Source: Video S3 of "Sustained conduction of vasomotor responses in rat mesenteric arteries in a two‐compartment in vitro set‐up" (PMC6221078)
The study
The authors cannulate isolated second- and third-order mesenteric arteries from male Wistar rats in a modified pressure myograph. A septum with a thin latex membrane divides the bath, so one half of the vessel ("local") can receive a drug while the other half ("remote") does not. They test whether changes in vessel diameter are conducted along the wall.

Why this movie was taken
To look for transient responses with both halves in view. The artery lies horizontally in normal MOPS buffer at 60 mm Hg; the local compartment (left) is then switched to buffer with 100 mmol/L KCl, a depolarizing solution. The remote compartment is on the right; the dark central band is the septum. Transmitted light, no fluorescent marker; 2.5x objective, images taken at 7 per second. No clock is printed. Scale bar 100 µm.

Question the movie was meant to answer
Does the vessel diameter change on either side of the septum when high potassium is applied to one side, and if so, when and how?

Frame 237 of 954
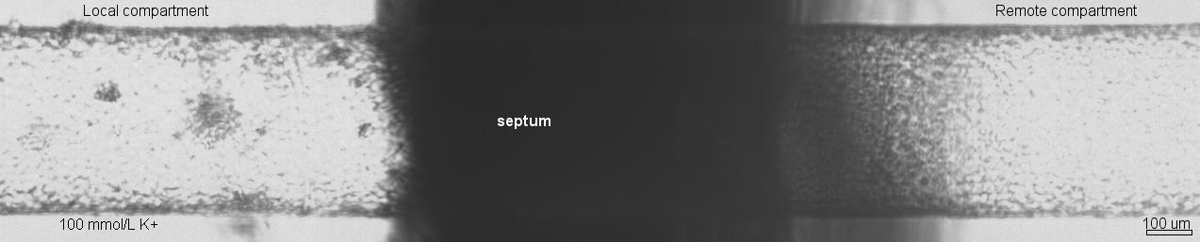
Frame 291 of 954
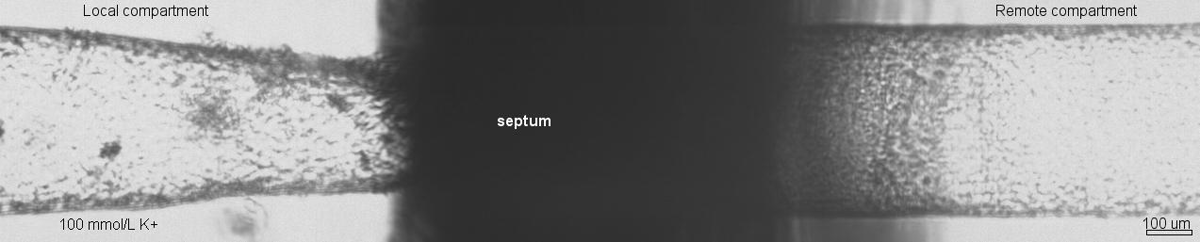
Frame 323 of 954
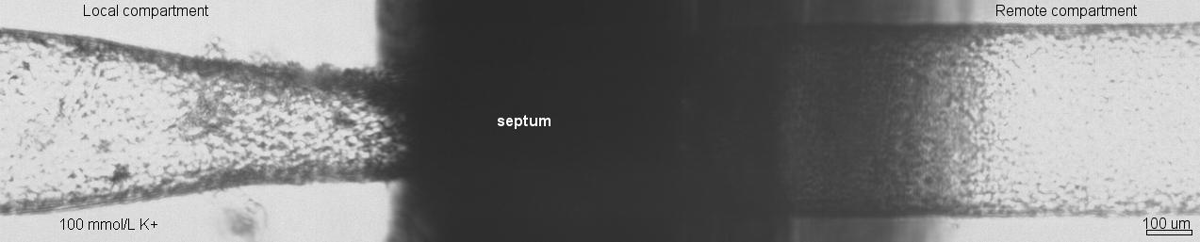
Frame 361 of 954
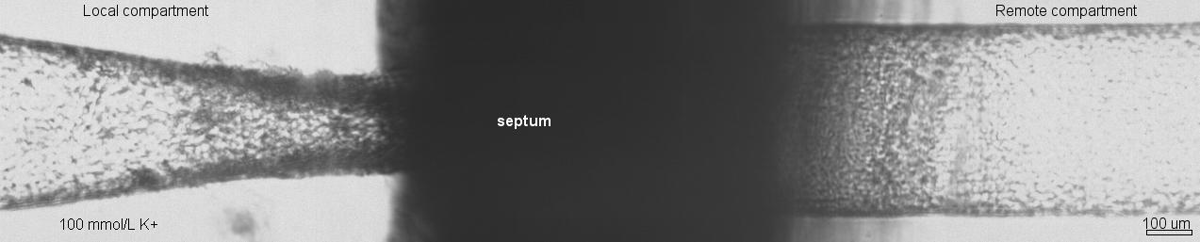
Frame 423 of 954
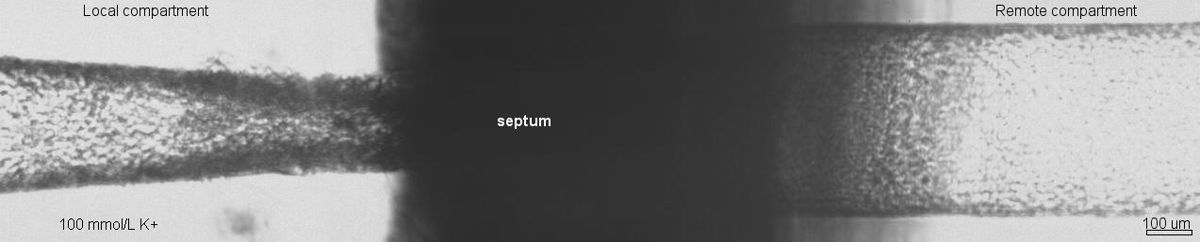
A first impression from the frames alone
The twist may be transient: the wall appears to rotate away and then unwind, rather than continuing through half a turn. The notes read the clump's return from the lower edge toward the axis as passage onto the opposite face, about half a turn. The close-ups suggest another reading. Before potassium, the upper outline at the far end carries a bright bead-like tag and, roughly 100-150 µm nearer the septum, a dark tuft. Both leave the outline as the wall rotates (frames 273-436: smooth edge, specks spreading down the near face). From about frames 463-543 a bead-like tag and a tuft with similar spacing reappear on the same edge at nearly the same axial positions, while the clump moves back toward the axis. A half turn would put the original upper tags at the lower edge, so if these are the same tags the wall has mostly unwound. The return overlaps the late contraction of the far wall. Inference: a tube held against rotation at both ends, whose contraction makes torque, twists in its middle when one end contracts first and untwists once the rest catches up. Rotation would then read out uneven activation along the wall. This would revise the notes' half-turn estimate.

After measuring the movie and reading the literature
Artery twists, pauses and partly unwinds while constricting
In one rat artery given high potassium on one side of a septum, the wall turned about its long axis by roughly 50-70 degrees, nearly stopped for about ten seconds, then turned part of the way back while the narrowing finished.

The first reader proposed that the potassium-treated artery twists and then unwinds, instead of turning through half a circle. In this one vessel the direction of motion does reverse. The return is partial, and the cause cannot be tested from the available films.

Two tests did not help the claim. Tracks long enough to start inside the first turn were undecided: of 26, 8 reversed, 7 kept their direction and 11 barely moved. The face opposite the clump should show the mirror motion, up then down, but only 8 tracks did while 15 kept rising. The evidence for reversal therefore rests on the clump-bearing face, mainly in the left of the field.

On that face it is strong. Opposed speck streams, as both faces of a turning tube would give, appear at frames 241-335, almost vanish at 345-410, return at about 415-540 and stop. With non-overlapping seeds followed through the pause, 19 of 21 specks at x<60 moved down and then up, and none continued down. Across the visible local segment 44 of 76 reversed and 2 of 76 continued down; most others moved too little. Inside the first turn the same method found 22 of 28 continuing and 2 reversing. One distinct speck shows the sequence: -55°, -27°, then -46°. The clump moved from -16° to somewhere between 36° and 57°, then settled at 12°. The wall gave back roughly 30-60% of its turn over most of the visible length. The returning tags fit, but their identity is unproven.

Timing suggests a cause. Narrowing spreads leftward, reaching 10% at frame 253 at x 250 and 345 at x 10. The far wall turns while its own diameter hardly changes, so it appears to be carried by the part already contracting. I infer that late contraction, perhaps out of view near the cannula, turns it back. Against this, rotation is near zero while far-wall narrowing is fastest, and the wall still turns by 28° beside the septum. Slack, tethers, one-sided drug arrival or recoil remain possible.

The paper does not mention rotation, yet Figure 4C plots this recording with its crossing streaks. Its other figures and supplementary images show nothing on this point. The nearest paper opened predicts slight torsion from helical smooth muscle (PMC4792346); observed partial reversal is what remains new in the papers searched. The vasomotion films show no obvious twist, but do not test a one-sided onset. The next step is wall beads along the whole local segment, under uniform and end-first potassium.

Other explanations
1. Continued half turn, clump passing to the far face: about 0.04. Would need the near-face specks to continue: 0 of 21 at x<60 do, 2 of 76 overall. The inconclusive long tracks (8 reversed, 7 kept direction of 26) keep it above zero.
2. Camera, bath or whole-vessel shift: about 0.02. Both faces would move together, but streams are opposed. The remote wall moves at most 1.1 px vertically and about 4 px along its axis.
3. Push by the solution change: about 0.05 as sole cause. The flow shadow is gone by 237; turning starts at about 241 with the narrowing. One-sided arrival of potassium is not excluded.
4. Slack, off-axis mounting or tissue tethers acting as the vessel shortens (clump moves about 45 px toward the septum): about 0.25. Needs no helical wall; cannot be separated here.
5. Elastic recoil or slip at the septum causing the return: about 0.15. The ten-second pause argues against simple recoil; not tested.

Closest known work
Nearest, opened at passages: PMC4792346. Mouse carotid smooth muscle has a mean right-handed helix (about 2.4° inner, 5.0° outer layer), and the authors state a slight net helix "will create a slight torsion in the artery wall, which changes with SMC contraction". Same: contraction-linked torsion is expected. Left as new: seeing it, its size of tens of degrees, and its partial reversal in one contraction.
PMC13378480 (opened by word search, no match for twist, rotat, torsion): helical smooth muscle in engineered vessels.
Not opened, abstracts only: PMC6169741 (KCl at one end of rat mesenteric arteries, spreading Ca2+ and constriction); PMC5686114 (artery twisted from outside).
Nine searches, PubMed Central titles and abstracts only; older vessel-mechanics work is poorly covered.

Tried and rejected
- Half-turn reading: not supported.
- "Mostly unwound": narrowed to roughly 30-60% over most of the visible segment; my earlier 45-60% came from the clump alone.
- Confirming the reversal on the far face: failed (8 up-down against 15 up-up).
- Long tracks from inside the first turn: inconclusive.
- Tag identity: unproven.
- Debris as a drift reference: failed, a moving strand crosses it; the remote wall was used.
- Twist in s004 and s008: texture too coarse.

